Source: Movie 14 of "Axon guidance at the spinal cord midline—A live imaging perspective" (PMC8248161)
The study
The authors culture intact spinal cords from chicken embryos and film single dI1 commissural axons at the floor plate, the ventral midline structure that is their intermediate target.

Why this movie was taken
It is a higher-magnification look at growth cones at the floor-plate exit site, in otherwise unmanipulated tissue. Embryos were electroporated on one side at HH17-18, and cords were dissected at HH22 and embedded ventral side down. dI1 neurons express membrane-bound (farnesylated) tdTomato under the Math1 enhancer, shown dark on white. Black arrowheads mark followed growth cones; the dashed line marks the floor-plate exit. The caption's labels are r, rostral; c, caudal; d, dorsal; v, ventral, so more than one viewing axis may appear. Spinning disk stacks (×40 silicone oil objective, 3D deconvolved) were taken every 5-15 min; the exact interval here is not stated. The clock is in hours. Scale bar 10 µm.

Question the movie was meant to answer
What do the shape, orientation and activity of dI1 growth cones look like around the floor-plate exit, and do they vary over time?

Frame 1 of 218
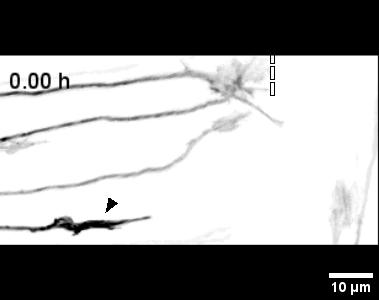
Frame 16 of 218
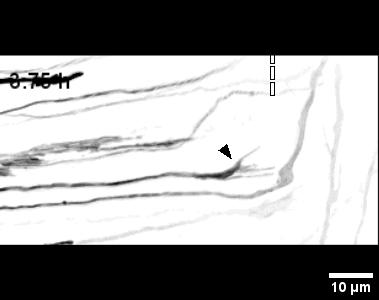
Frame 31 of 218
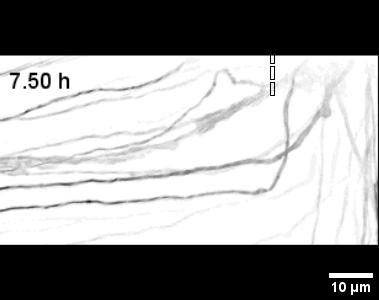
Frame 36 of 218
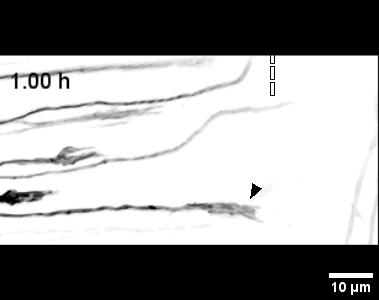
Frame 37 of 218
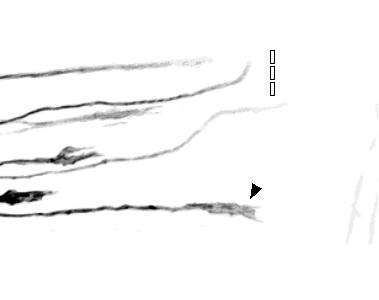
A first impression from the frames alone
A dI1 growth cone enters the floor plate, stalls, then retreats out of the field. Seen: it appears at the entry edge by 2.25 h, and its tip reaches roughly 18-20 µm into the field, still about 40 µm short of the exit. It stays there from about 3.25 to 4.75 h. By 5.75-6.5 h only about half that length remains, at 7.25 h only a dot is left at the edge, and at 7.50 h nothing. Had it advanced, a dark shaft should remain, as for its neighbours. Neighbouring axons hold their positions. The notes do not mention this. Inference: prolonged stalling and retraction may occur in unmanipulated midline tissue, from premature repellent sensitivity, failed adhesion, or stress in a high expresser. The exit may therefore not be the only point where crossing can fail.

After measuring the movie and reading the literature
A midline growth cone pauses, then pulls back
In a chick spinal cord filmed in culture, one very bright nerve-fibre tip advanced about 20 micrometres into view near the midline, hovered there for about two hours, and then shortened until it was gone while neighbouring fibres stayed in place.

Limits first: the base of the process, its fate after 7.5 h and its depth after 5.75 h are not in the file. Whether a whole axon or only a branch withdrew, and why, could not be tested.

The movie was made to show two growth cones leaving the floor plate. A third, unmarked and strongly labelled process lies behind the clock. It appears at the left edge at 2.0 h and reaches about 15 µm by 3.25-3.5 h. Its tip hovers at 15-23 µm until 5.25 h, drops to 8-12 µm, briefly re-extends to 14-17 µm at 6.25 h, and is gone from 7.0 h apart from a dot at 7.25 h. Neighbouring axons keep their shafts and positions. The observation is confirmed for this one process, though the retreat is not smooth.

The first reader placed this at floor-plate entry. The marked floor plate in Movies 9 and 4 is about 138 µm wide, whereas the left edge here is only about 61 µm from the exit mark. By inference the process comes into view near the midline and withdraws to or behind it.

Loss from the imaged volume was the main artefact to exclude. The tissue band does sink ventrally by about 4-6 µm between 2.0 and 5.75 h. Yet the 3D rotations show the process already shortened, from about 22 to 9 µm, while still inside the band. Drift may contribute to the final disappearance but does not explain the earlier retreat.

In the same movie a thinner process condenses, beads and disappears in the same period. In Movie 13 one growth cone that had hovered at about 31-39 µm forms a dark terminal bulb and recedes to about 8 µm over two hours, with a forked base visible. Movies 9 and 4 showed none obvious, with a test that could miss single events. So 1 of 3 usable movies repeats it.

The source paper reports that most growth cones split in the floor plate and that one branch is retracted. A long losing branch is therefore the leading explanation. A whole axon withdrawing, perhaps as a stressed high expresser, is nearly as likely; the saturated label and the beading nearby point that way, while bright growth cones that advance normally point against it. Premature repellent sensitivity has no evidence here.

The paper states that axons did not pause during crossing and, in the passages I read, does not mention this process. Stalling (9%) and early turning (11%) were already scored in chick open-books carrying a wild-type PlexinA1 construct. This is a new example of a known kind of behaviour, worth a count in the raw data rather than a new conclusion about guidance.

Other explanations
(a) Losing branch of a transient split, about 0.45. For: the paper reports that 80% of growth cones (N = 4 embryos, 116 axons) split in the floor plate and one branch retracts, and the Movie 13 case has a forked base. Against: the process here is thick, about 20 µm long in the field, lasts about 5 h, and no sister branch is seen; the paper's illustrated split resolves in about 1 h.

(b) Dying or photostressed high expresser, about 0.4 (together with non-pathological whole-axon retraction). For: most core pixels are saturated; the beaded neighbour disappears in the same hour. Against: other very dark growth cones advance normally (not counted); the top process does not visibly bead and re-extends at 6-6.25 h. Light dose and cell survival: not testable.

(c) Drift out of the stack, about 0.1-0.15. For: in pure dorso-ventral views the tissue band shifts ventrally 16-26 px (4-6 µm) between 2.0 and 5.75 h, and faint ink sits in a flat line near the bottom at 5.75 h. Against: the process is already shortened while inside the band at 5.75 h; the neighbours persist. Drift could still cause or help the last disappearance at 6.75-7.25 h.

(d) Display, clock overlay or bleaching, under 0.02. The clock is constant; neighbours fade by about half, but the dark core is still saturated while it shortens.

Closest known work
Nearest opened: PMC7775108 (passages only). Time-lapse of chick open-book commissural axons expressing pHluo-PlexinA1. In the wild-type-receptor condition 9% of growth cones stalled and 11% made early turns (3 embryos, 211 growth cones; the category pools premature turning and turning back); in a faster series 9% split, called transient. Same: stalling and deviation during floor plate navigation in a nominally normal condition. Differs: receptor is overexpressed, preparation is open-book, and straight withdrawal is not described in the passages read. It also notes high, fast laser toxicity in its mouse preparation.

PMC8248161 (source, opened in part): same tissue; reports transient splitting with retraction of one branch, and states no pausing. It does not describe a process that hovers about 2 h and withdraws completely.

Left as new: one timed example, with one similar case in Movie 13, of a straight withdrawal inside the floor plate of an intact, unmanipulated cord.

Not opened: Godement 1994, seen only as cited in the source, retinal axons stall for hours at the chiasm; PMC3104994, abstract opening only, stalling in Slit and Robo mutants.

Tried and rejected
I tried to place Movie 14 inside Movies 9 and 13 by template matching to recover a wider field. A first run returned no output; the second gave best correlations of only about 0.5-0.58, at inconsistent positions, so no wider view was found. Caveat: the search used one scale and was not validated on a known crop.

Kymographs of Movies 9 and 4 showed no obvious backward slope, which counts against withdrawal being common. The same kind of band-maximum display does show the retraction in Movie 13, but crowded bands, a shear step in Movie 9 and lower resolution in Movie 4 mean single retractions could be missed. Growth cones were not counted, so no rate is claimed.

A second dark process at the bottom edge of Movie 14 (2.25-4.75 h) also comes and goes, but it lies on the crop boundary and was not counted. An automatic search for the beaded process also picked up neighbouring axons, so only its spots near rows 145-160 were used, together with the pictures. Two failed scripts produced no evidence.

